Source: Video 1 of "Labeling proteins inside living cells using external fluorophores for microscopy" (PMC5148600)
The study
The authors use the pore-forming bacterial toxin streptolysin O to open the membrane of cultured mammalian cells for a short time, load dyes that normally cannot enter, let the membrane reseal, and image the labelled proteins in the living cells.

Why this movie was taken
It is a test of live super-resolution imaging (dSTORM) with a loaded dye. A U2OS human cancer cell was loaded with phalloidin-Alexa647, which binds actin filaments; phalloidin also stabilises actin. Glutathione and Oxyrase (an oxygen scavenger) were added so that the dye blinks; a 405 nm laser activates it and a 640 nm laser switches it off. The single panel is reconstructed from positions of single dye molecules, on a black-red-yellow-white scale. Each movie frame combines 500 camera frames of 100 ms (50 s), with a 250-frame moving window, so neighbouring frames are 25 s apart and share data. The clock at bottom right is real time in min:s, from 00:00 to 32:55. No scale bar is visible in the first and last frames.

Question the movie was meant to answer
Can actin structures be followed over time in a living cell by this method, and do they change in arrangement or position?

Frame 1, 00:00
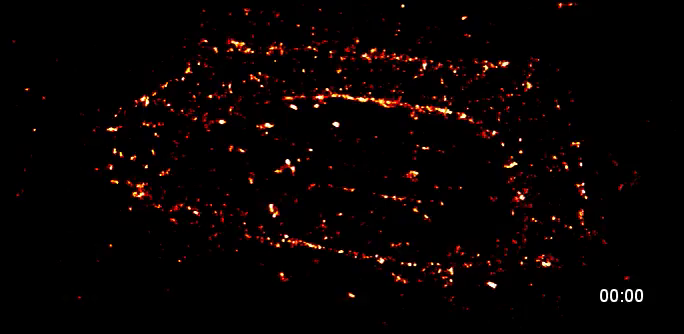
The actin cytoskeleton of this U2OS cell is a set of filaments that grow by adding subunits, are severed and disassembled, and are pulled on by myosin II. In adherent cells generally, filaments crosslinked into contractile stress fibres carry tension between adhesions, while the cortical and edge networks turn over within seconds to minutes. Phalloidin-Alexa647, let in through streptolysin O pores, marks only polymerised actin. It also slows filament disassembly, so the probe may damp the dynamics it reports, and oxygen removal and laser light add stress. The test is whether, after resealing, these structures can still be followed as they rearrange.

At the start, the cell keeps an organised, elongated actin layout. Two long, gently curved bundles, probably stress fibres or arcs, run along opposite flanks of a sparsely labelled interior, and a looser row of clusters lies outside one of them, probably near the cell margin. Short, roughly parallel segments cross the interior, where compact bright clusters could be dense actin foci, dye aggregates or repeatedly blinking molecules. The beaded bundles need not be broken filaments, since 50 s of blinking samples only some bound dyes. One frame cannot show movement or prove that the cell is healthy.

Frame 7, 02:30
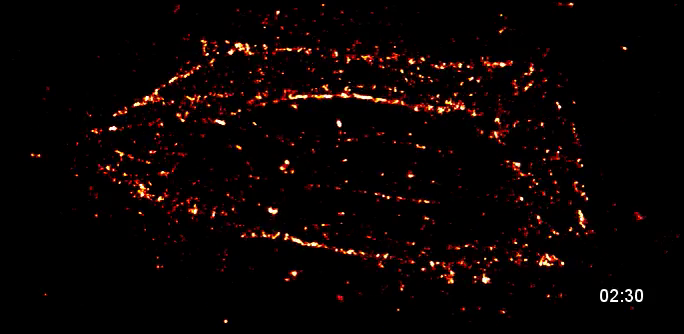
Over these two and a half minutes the cell holds its actin layout, with only a hint of movement in its long flank bundles. The outer row beyond the upper arc and the broad half of the lower bundle each come to lie slightly nearer the cell's long axis, by roughly half a percent of the cell's length. That is close to what such sparse labelling can resolve, but the two shift in opposite directions, so drift of the whole field would not explain both. Myosin II tension drawing bundles inward is one possible cause.

At the narrow end, the broken row along the oblique margin becomes more continuous within about a minute. The strand at the tip, however, already reached as far out at 00:50 as at 02:30, and its visible end comes and goes between those times. Patchy dye sampling of a fixed strand, perhaps anchored at an adhesion, fits this better than protrusion.

Inside, an elongated focus near the lower bundle becomes compact, perhaps by actin condensing or an aggregate reorienting. A short interior strand that shows briefly near 00:50 could be one burst of blinking, since neighbouring frames share data.

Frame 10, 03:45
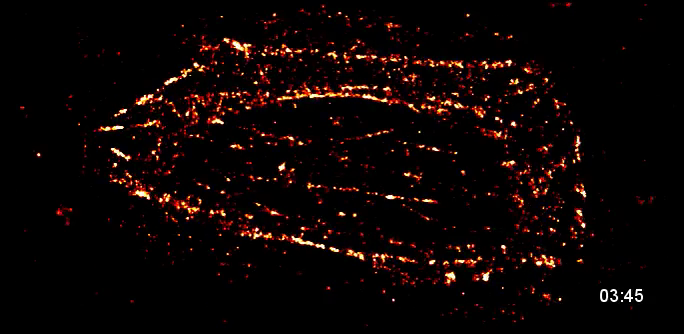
The cell's upper arc can now be read as two parallel strands while a set of fine filaments becomes readable inside the cell. The second strand lies just outside the arc's crest, separated by under 2% of the cell's length, and on the broad half of the arc a matching outer strand appears beside the original line. Either the arc was compound from the start and its outer strand was undersampled, or filaments are splaying off it. Thin strands also run through the interior roughly along the cell's long axis, some slightly oblique. The longest, near mid-cell, was already faintly present and fills in along its existing track. Labelling becomes about a third denser across the cell over this interval, so more blinking molecules probably explain much of this, though new assembly or bundling cannot be excluded.

At the narrow end, the short strands sharpen without moving outward. The focus near the lower bundle, which I described as becoming compact, is again an oblique streak, so lasting condensation now looks unlikely; uneven blinking or reorientation fits better.

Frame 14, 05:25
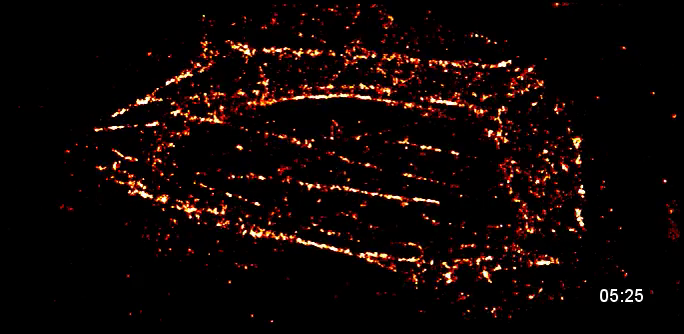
The cell's upper arc shifts its dense actin outward on the broad half while its interior resolves into a more clearly parallel array. At 03:45 two strands share that half; by 05:25 the outer one dominates, as if filaments were being recruited to it or the inner one were losing them. At the crest the original inner strand still dominates, so the change is local. The mid-cell filament becomes nearly continuous, yet its end facing the broad side stays put. This supports denser dye sampling, or actin added alongside, over lengthening at that tip. A compact focus below it extends into a thin strand of similar slant, and another appears near mid-cell, while the strand slanting the opposite way fades after 04:35; blinking could unmask or hide such fine filaments.

At the narrow end, the strand running inward from the tip becomes continuous with no clear tip advance. A bright interior focus disappears after 04:10, more like a bleached or moving dye aggregate than a stable actin node. Along the lower flank, a fine branch diverges outward from the bundle by 05:00 and persists, perhaps filaments splaying off it or becoming better sampled.

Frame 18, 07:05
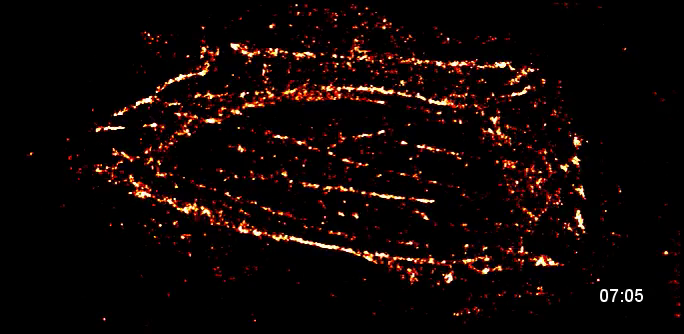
The cell's broad side and upper arc now reorganise more than its central array. Between the interior and the broad margin, a compact patch of actin appears by 06:15, rounds up, then spreads into a loose mesh by 07:05, while the adjoining row of clusters breaks up. Probably this is a loosely crosslinked network remodelling faster than tension-bearing bundles, though overlapping blinks could create part of the mesh. Two short oblique strands at the nearby upper corner, faint earlier, become distinct from 06:15; they are probably small bundles becoming better sampled.

The upper arc resolves into two strands at its crest. The inner one keeps its track while the outer brightens and joins the arc's broad-side segment, so a compound bundle may be loosening. Since the start, the row beyond the arc and the broad half of the lower bundle have both moved toward the cell's long axis, each by a little over 1% of the cell's length, whereas the mid-cell filament has not shifted. Opposite shifts around a still centre point to real bundle movement, probably contractile.

Near the narrow tip, the inward strand loses its continuity without clear tip retraction. The oppositely slanted interior strand returns near its old place, so blinking explains its fading well.

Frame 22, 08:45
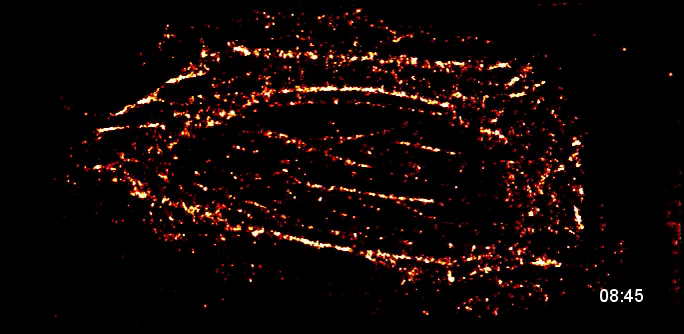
The cell's upper arc comes apart: its inner strand leaves the bundle and moves inward, toward the cell's middle. The two crest strands were separated by under 2% of the cell's length at 07:05 and lie about 2.5% apart by 08:45, leaving a bright, continuous outer strand, a clear gap and a thin inner strand. The inner strand steps inward through successive non-overlapping windows, so chance blinking does not explain it. In other U2OS cells, transverse arcs flow toward the cell centre (PMC4714978); this strand moves in that direction, though those arcs fuse as they go, whereas these filaments separate. Myosin II pulling on a loosened bundle is probable but not shown.

Toward the narrow end, the lower flank becomes more diffuse while its middle stays compact, perhaps because crosslinking is looser there. The inward strand at the narrow tip becomes continuous again along its former path without tip advance, so its earlier gap was probably undersampling. The nearby margin briefly shows a double track at its inner end.

The broad-side mesh spreads closer to the margin and keeps changing pattern. Inside, a curved strand below mid-cell appears at 07:30, then fades, so it remains weak evidence for turnover.

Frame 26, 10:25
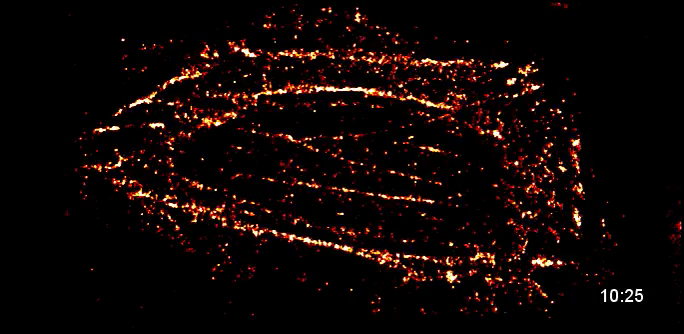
The cell keeps drawing the arc's inner strand inward while it gathers actin at the arc's narrow-end foot. The inner strand becomes sparse by 10:25, but what remains lies farther from the outer strand than at 08:45, so thinning along a moving strand explains its gaps better than merging outward. The outer strand stays strong at the crest, while its broad half begins to sag inward.

At the foot, scattered clusters form a slanted strand bordering the sparse interior by 09:35; it strengthens at 10:00 and broadens into a patch by 10:25. Filaments may be drawn together by myosin or crosslinkers there. Toward the broad side, an oblique filament above the mid-cell one, clear since 04:00, begins to lose label while its neighbours keep theirs, so it is probably disassembling or leaving the imaged plane.

The long mid-cell filament shows a dotted continuation toward the narrow end from 09:35; because its broad-side end stays put, better labelling is the simplest reading. The inward strand at the narrow tip is gapped again without tip retraction. Outside the lower flank near the narrow end, sparse label reaches slightly farther out, perhaps a new edge lobe.

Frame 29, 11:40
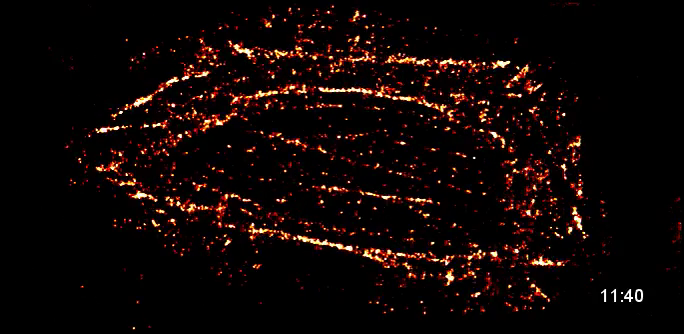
The cell's inner arc strand is readable again at 11:15, but farther inward than before, so the two strands are still separating. Across the crest it now lies about 3% of the cell's length from the outer strand, and it thins again by 11:40. The outer strand's broad half also keeps moving inward. Contractile flow of the arc toward the cell's middle would do this, although release of tension in one strand is also possible.

The actin border at the arc's narrow-end foot extends. The patch there loosens by 10:50, then a slanted row of clusters runs on from it toward the narrow end, still present at 11:40. Filaments may be aligning under tension along the edge of the sparse interior.

Outside the lower flank near the narrow end, a faint lobe of actin extends outward and gains label while total labelling stays level, so a small protrusion is likelier than better sampling alone. The mid-cell filament loses its dotted continuation while its broad-side end stays fixed, weakening the case for added actin. Along the lower flank, a short crosswise cluster appears at 10:50 and persists in non-overlapping data, perhaps a local rearrangement. The narrow-tip inward strand becomes continuous again without advance.

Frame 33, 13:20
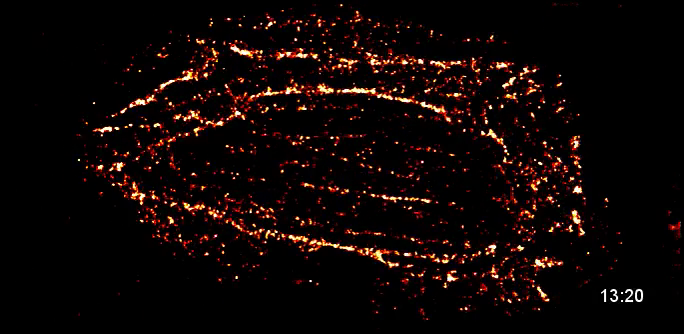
The cell's upper arc and broad-side border both draw inward while more actin lines the sparse interior. The thin inner arc strand moves still farther from the outer one, and the outer strand's broad half is displaced in the same direction. At the arc's broad-side end, the hook breaks up by 12:05, then reads as a curved strand leading into the mesh by 12:55 to 13:20; over the past five minutes this end has shifted toward the cell's middle by about 2% of its length. The lower flank's end also bends up toward the mesh. Loose network actin is probably being pulled into a curved, contractile border, while the hook's gaps fit intermittent blinking.

At the narrow-end foot of the arc, the slanted row fills in and persists across non-overlapping data, strengthening the case for a real, aligned border strand. The nearby oblique margin also shows a bent link toward the upper flank by 12:30.

The lower flank bundle keeps moving inward on its broad half. Its crosswise cluster disperses and the gapped bundle becomes continuous there, so the local rearrangement I suggested was transient or a sampling effect. The mid-cell filament stays put, which rules out general drift.

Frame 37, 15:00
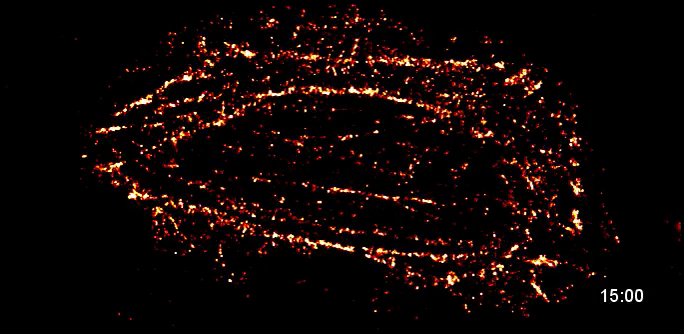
The cell's broad-side border changes in appearance more than in substance. The curved strand at the arc's broad-side end lasts through 13:45, looks broken from 14:10, and leaves mainly a short cluster by 15:00. The number of labelled molecules along its line varies between separate windows no more than chance sampling would give, so the border probably persists and is sparsely sampled; dispersal of the actin is not required. The arc's adjoining end becomes diffuse. Slow inward drift of the flanks continues: the row beyond the arc lies about 1.7% of the cell's length closer to the long axis than at the start.

At the narrow-end foot of the arc, the border strand persists across non-overlapping data and rejoins the arc more continuously by 15:00. Between it and the oblique margin, scattered actin becomes a thin strand, faint from 13:45 and clearer at 15:00; filaments may be aligning under tension, or an existing bundle may be better sampled. The margin's bent link fragments.

The mid-cell filament's continuation toward the narrow end returns from 14:35 on its old line, favouring undersampling of an existing filament over repeated regrowth.

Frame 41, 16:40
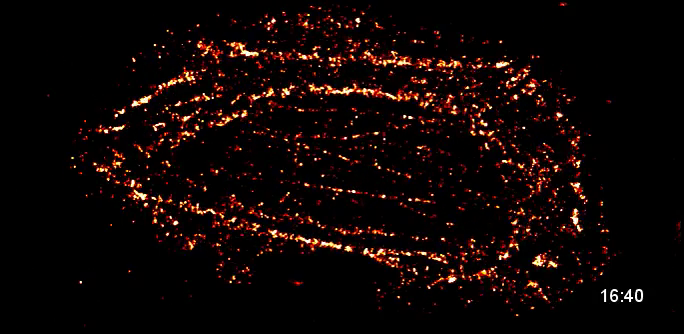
The cell now borders the broad side of its sparse interior with two curved actin strands that reach toward each other. The strand from the arc's end lies nearer the cell's middle than the hook did at 08:00, and it stands out more clearly from its surroundings than before. The lower flank's upward bend grows from 15:50. Both remain at 16:40, in non-overlapping data, so a real border is gathering or sharpening here. Myosin or crosslinkers may be aligning loose actin along this edge; some of the gain could be sampling.

The lower flank itself has moved inward: its broad half lies about 2.5% of the cell's length closer to the long axis than at 00:00, opposite in direction to the row beyond the arc. Contraction drawing the flanks together is the simplest cause.

Beyond the border, the mesh's compact streak disperses into scattered actin, and near the lower corner an elongated cluster appears rounder without leaving its place. At the narrow tip, sparse label appears slightly beyond the tip strand, too weak to show protrusion. The mid-cell filament becomes dotted again without shifting sideways, so it is probably undersampled rather than disassembling.

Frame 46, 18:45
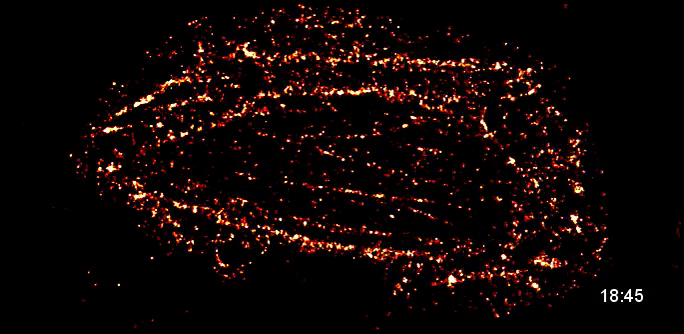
The cell loosens the lower part of its broad-side border while the upper arc begins to spread apart on its broad half. There the single outer strand of 16:40 reads as two by 18:45, one displaced outward and one lying about 2% of the cell's length farther in. Either the bundle is coming apart or fresh filaments are joining on its outer side.

Along the border, the opposing strand from the lower flank is a clear curve through 17:30, then scatters from 17:55 and stays weak, so crosslinking or tension there has probably lapsed. The strand near the arc's end shows as a bright bend by 17:30 and only a short, steep segment by 18:20 to 18:45. Its line still carries label at an unchanged rate, so this part is probably lasting and patchily sampled.

Nearby, the rounder patch at the lower corner looks elongated again by 17:05 in the same place, as expected of a fixed actin cluster. Outside the lower flank toward the narrow end, a thin hooked strand sharpens at 17:30 and partly persists to 18:45; it outlines one side of the small lobe there and probably marks the cell edge. Below the mid-cell filament, an oblique strand becomes clear at 18:20; those windows share data, so new assembly is unproven.

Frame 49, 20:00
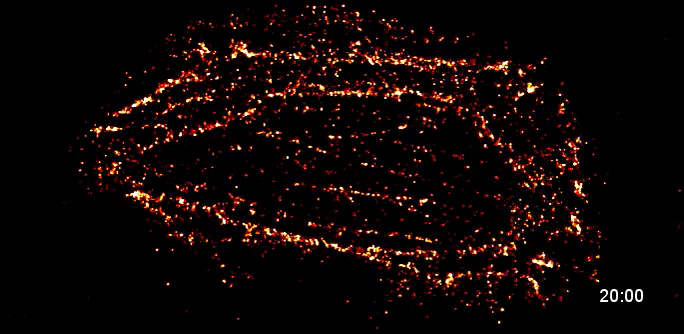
The cell's upper arc starts to part along its crest. By 20:00 a faint strand lies just outside the bright one, continuous in position with the outer strand on the arc's broad half, so the bundle appears to be separating lengthwise. Loss of crosslinking or uneven pulling could do this; new filaments assembling outside the arc could look similar.

On the broad side, the short, steep segment below the arc's end reads as a compact rod by 19:10, bends at 19:35, and by 20:00 belongs to a looser chain linking the arc to the mesh. Because label keeps arriving along the same line, this is probably one lasting border seen in pieces. The lower flank's end forms a weaker upward-curving strand at 19:35.

At the narrow-end foot of the arc, the border strand stays continuous. Outside the lower flank, actin near the narrow end thins and its outer limit lies slightly nearer the flank than at 18:45, consistent with slight local edge retraction, while the hooked rim of the small lobe looks broken. The oblique strand below the mid-cell filament fades by 19:10, weakening any case for its new assembly. A thin strand just inside the lower flank is clearer from 19:35; it was visible earlier and has moved inward alongside the main bundle.

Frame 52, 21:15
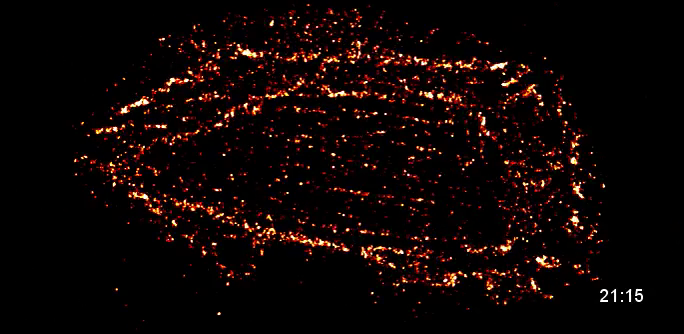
The cell's upper arc is now clearly coming apart into diverging strands. The new outer strand along its crest stands about 2% of the cell's length outside the bright one, and the bright strand edges inward. The thin strand parallel to the arc on its inner side, readable along much of the interior by 21:15, lies where the strand that left the arc at about 07:30 would be expected. It has therefore probably persisted and moved, and is now better sampled. Known arcs in U2OS cells flow inward and fuse (PMC4714978), so outward movement of one strand is unusual; unequal tension between strands or a pull from the row beyond could cause it.

On the broad side, the chain from the arc to the mesh opens into a loose double strand by 20:25 and reads as a short, steep segment by 21:15, still on the same line. The lower flank's end stays bent upward. At the upper corner, a short oblique strand shows by 20:50 where one has been visible since early on.

Outside the lower flank toward the narrow end, the curved outline of a small lobe is readable again by 20:50 in its earlier place, so it had been undersampled rather than disassembled.

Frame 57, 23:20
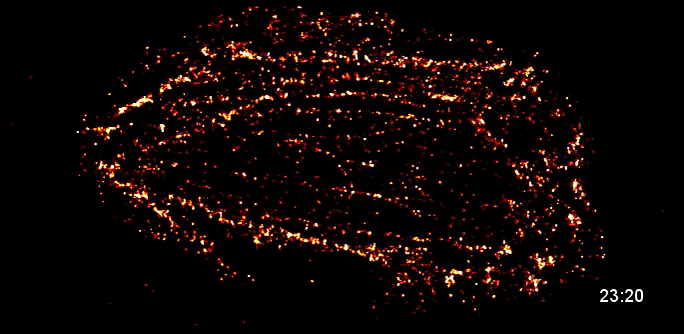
The cell continues to fan its upper arc into several strands. Along the crest, the outermost strand moves outward and the former main strand inward, so the gap between them grows from about 2% to 3% of the cell's length; on the broad half, too, strands diverge. As they separate, the dense arc becomes a set of weaker parallel rows. Its patchiness therefore reflects a bundle coming apart, beyond any loss of label. Failing crosslinks or unequal tension along neighbouring strands are possible causes. The thin innermost strand persists in non-overlapping data, as expected of a real filament bundle.

Below the arc's broad-side end, the border reads as a slanted cluster by 22:05, an oblique strand by 22:55 and a looser row by 23:20. All lie close to one line, so intermittent sampling of a lasting border is likelier than repeated realignment. The lower flank's upward bend is weak from 21:40.

At the upper broad-side corner, the short oblique strand looks broken by 22:05 without losing its place. Outside the lower flank, the small lobe thins to a few clusters while a straighter oblique strand leading toward it sharpens by 22:55, probably the cell edge between tip and lobe gathering actin.

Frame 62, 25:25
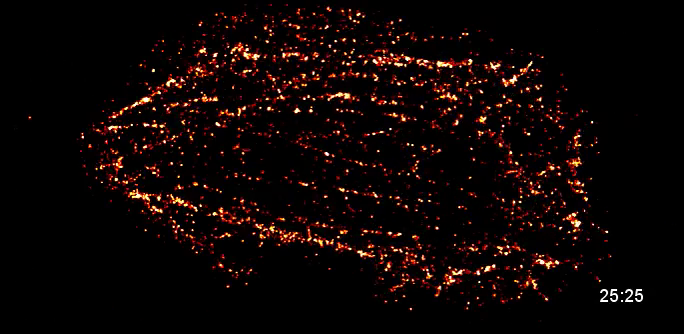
The cell loses its narrow-end border strand as the upper arc fans wider. The slanted strand at the arc's narrow-end foot, present since before 10:00, breaks up from 24:10 and does not recover by 25:25. Over the same interval the crest's outermost strand moves farther outward, leaving it about 4% of the cell's length from the former main strand. A shared cause is plausible: the arc and its foot may be losing crosslinks or tension together, though bleaching may weaken the label too.

On the broad side, the oblique border strand looks shorter by 24:35 and scattered by 25:25, but label continues to fall on its line, so lasting loss is not shown. At the lower broad-side corner, separate clusters line up by 25:00 into a strand, perhaps gathered by crosslinkers; the two windows showing it share data. The narrow end's oblique margin reads as a thin, straighter line without advancing.

Outside the lower flank, the straighter strand leading toward the lobe becomes patchy but stays traceable in pooled data. Inside, an oblique strand above the mid-cell filament is readable again from 24:35 to 25:25 on a line seen since early on, so it is probably an existing filament better sampled.

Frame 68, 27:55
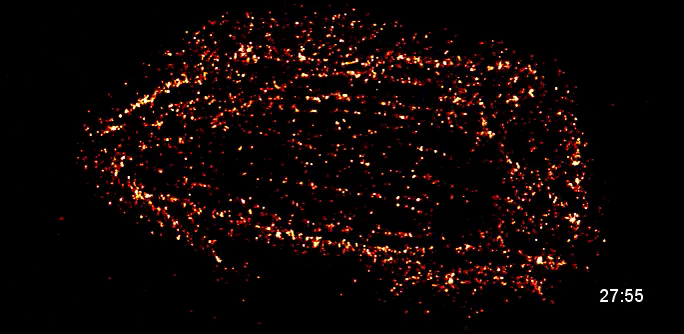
The cell's fanned arc reaches its widest spread yet. The outermost crest strand now lies closer to the row beyond the arc than to the strand it left, about 5% of the cell's length away, and on the broad half a strand has moved outward to match. Because the outer row has itself moved inward, the two are converging and may become linked. Filaments may be drawn together there by myosin or crosslinkers, whereas the inner strands now hold nearly still.

On the broad side, loose clusters line up by 27:05 into an oblique strand running from the arc's end toward the mesh, more continuous at 27:30 and traceable at 27:55. It lies on the same line as before, which favours a lasting border unevenly sampled. Outside the lower flank toward the narrow end, the oblique strand reaches the small lobe by 27:30 and ends in a bright cluster at 27:55, again along the existing edge.

The narrow end's oblique margin broadens from 26:40 into a looser band, perhaps as its filaments spread, without clear edge movement. The lower-corner strand scatters by 27:05. Inside, the oblique strand above the mid-cell filament fades by 26:15 as it has before, so sparse blinking explains it.

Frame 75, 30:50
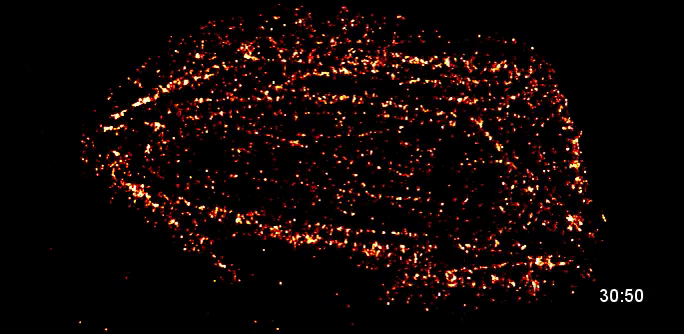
The cell pulls in its edge at the upper broad-side corner and gathers actin along the retreating rim. From about 28:45 the outermost label there withdraws by about 2% of the cell's length, and the adjoining broad margin reads as a sharp line at 30:00 before becoming patchier. Labelling grows denser across the cell from 29:35, so retreat of the outer limit is unlikely to be undersampling; contraction of the rim or loss of a thin edge network would fit. The denser labelling also makes several bundles look straighter.

The fanned arc strands keep their spacing, with the outermost still close to the row beyond. The border strand below the arc's broad-side end shrinks to a short hook by 28:45, is nearly lost at 29:10, and shows as a bright curve by 30:00 and an oblique line at 30:50, all on its old line. This supports a lasting strand intermittently sampled.

At the lower corner, clusters join by 30:50 into a long, straight strand, perhaps a bundle consolidating, but only its outer part was evident earlier. The narrow end's oblique margin is thin again from 29:10. Outside the lower flank, the oblique edge strand toward the lobe is patchy at 28:20 and clear at 30:00, in the same place.

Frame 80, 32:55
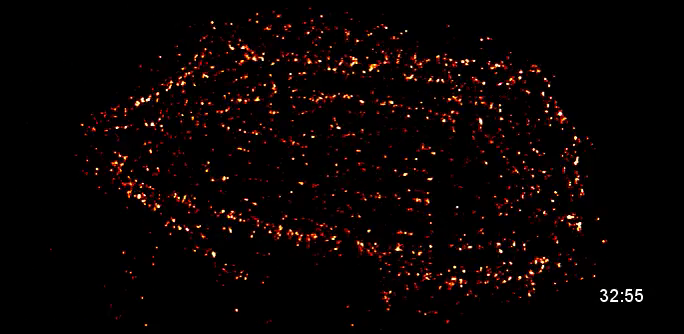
The cell withdraws thin edge actin at two corners while its fanned arc, lower flank and mid-cell filament hold their places. Beside the narrow tip, the sparse fringe outside the oblique margin, still rounded at 31:15, is largely gone by 32:30, leaving a more concave edge between margin and tip. At the upper broad-side corner the outer limit also keeps retreating. Local retraction or disassembly under tension would explain both, and total labelling does not fall at that time. The short tip strand reads farther outward by 32:05 to 32:30 and meets the edge there, but faint label had reached as far at earlier times, so this is weak evidence for extension.

On the broad side, the oblique border strand shortens to a hook by 31:15 and is whole again by 32:30 on its old line, favouring intermittent sampling of a lasting structure. The long lower-corner strand breaks into clusters by 31:15, so the consolidation I suggested is unproven.

At 32:55 nearly all actin dims at once without moving. Everything seen there was already present at 32:30, as expected if the last window holds only half the usual data, so this is not depolymerisation. Over the movie, large bundles could be followed as they moved, whereas fine filaments needed several windows to be read.

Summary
Actin filaments, bundled by crosslinkers and pulled by myosin II, brace adherent cells, while looser networks remodel between the bundles and at the edge. Phalloidin-Alexa647 reports only polymerised actin and may slow its turnover.

This U2OS cell kept a recognisable layout for nearly 33 minutes, but its large bundles moved. The lower flank and the row beyond the upper arc crept toward the long axis from opposite sides, by up to 4% and 2.5% of the cell's length, while the mid-cell filament stayed put. From about 07:30 the arc's inner strand left it and moved inward. From 18:45 the rest of the arc split again; its outermost strand moved outward, and by 27:55 the arc was a fan of weaker parallel rows.

The broad-side border drew inward until about 15:00 and then stayed on one line, despite seeming to form and scatter. A small lobe extended below the narrow end around 08:45–11:40. The narrow-end border strand was lost after 24:10, and the upper broad-side corner (from 28:45) and the narrow tip's fringe (31:15–32:30) drew in. The dimming at 32:55 reflects a half-filled last window.

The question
Yes for large structures. Their positions change steadily across many non-overlapping 50 s windows: the arc's strands separate by about 5% of the cell's length, and opposite flanks shift in opposite directions around a still centre, which excludes drift. Arrangement changes too, as one arc becomes several strands.

Fine filaments cannot be followed from one window to the next. Pooled over about 2.5 minutes, several interior filaments and the broad-side border lie on fixed lines for much of the movie, and their gaps and returns are no larger than chance sampling gives. One oblique interior filament did fade after about 09:35. The narrow tip did not clearly advance at any time. Without an identically imaged fixed cell or a second actin probe, small remodelling and sampling cannot be fully separated, and phalloidin may slow or alter the dynamics.

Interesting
1. The upper arc splits twice and one strand moves outward, whereas arcs in other U2OS cells flow inward and fuse (PMC4714978). Phalloidin, laser stress or falling myosin tension may be loosening the bundle. Confidence is high for the separation, low for the cause. LifeAct imaging of SLO-treated cells without phalloidin, with and without blebbistatin, would test this.

2. The cell's lower edge is concave between two lobes at 23:20 and 32:55, with the inward-moving flank bundle along the concavity. This could be a contractile arc between adhesions. Confidence is moderate for the shape, low for the mechanism. Imaging paxillin and a membrane marker, then cutting the bundle by laser, would test whether it recoils and the edge relaxes.

3. The interior filaments, corner strands and tip strand stay fixed while arcs and flanks move past them. They may be ventral stress fibres and adhesion-anchored bundles, with the moving arcs on a separate, less anchored layer. Confidence is moderate for the contrast, low for the identity. Paxillin labelling and three-dimensional imaging would test this.

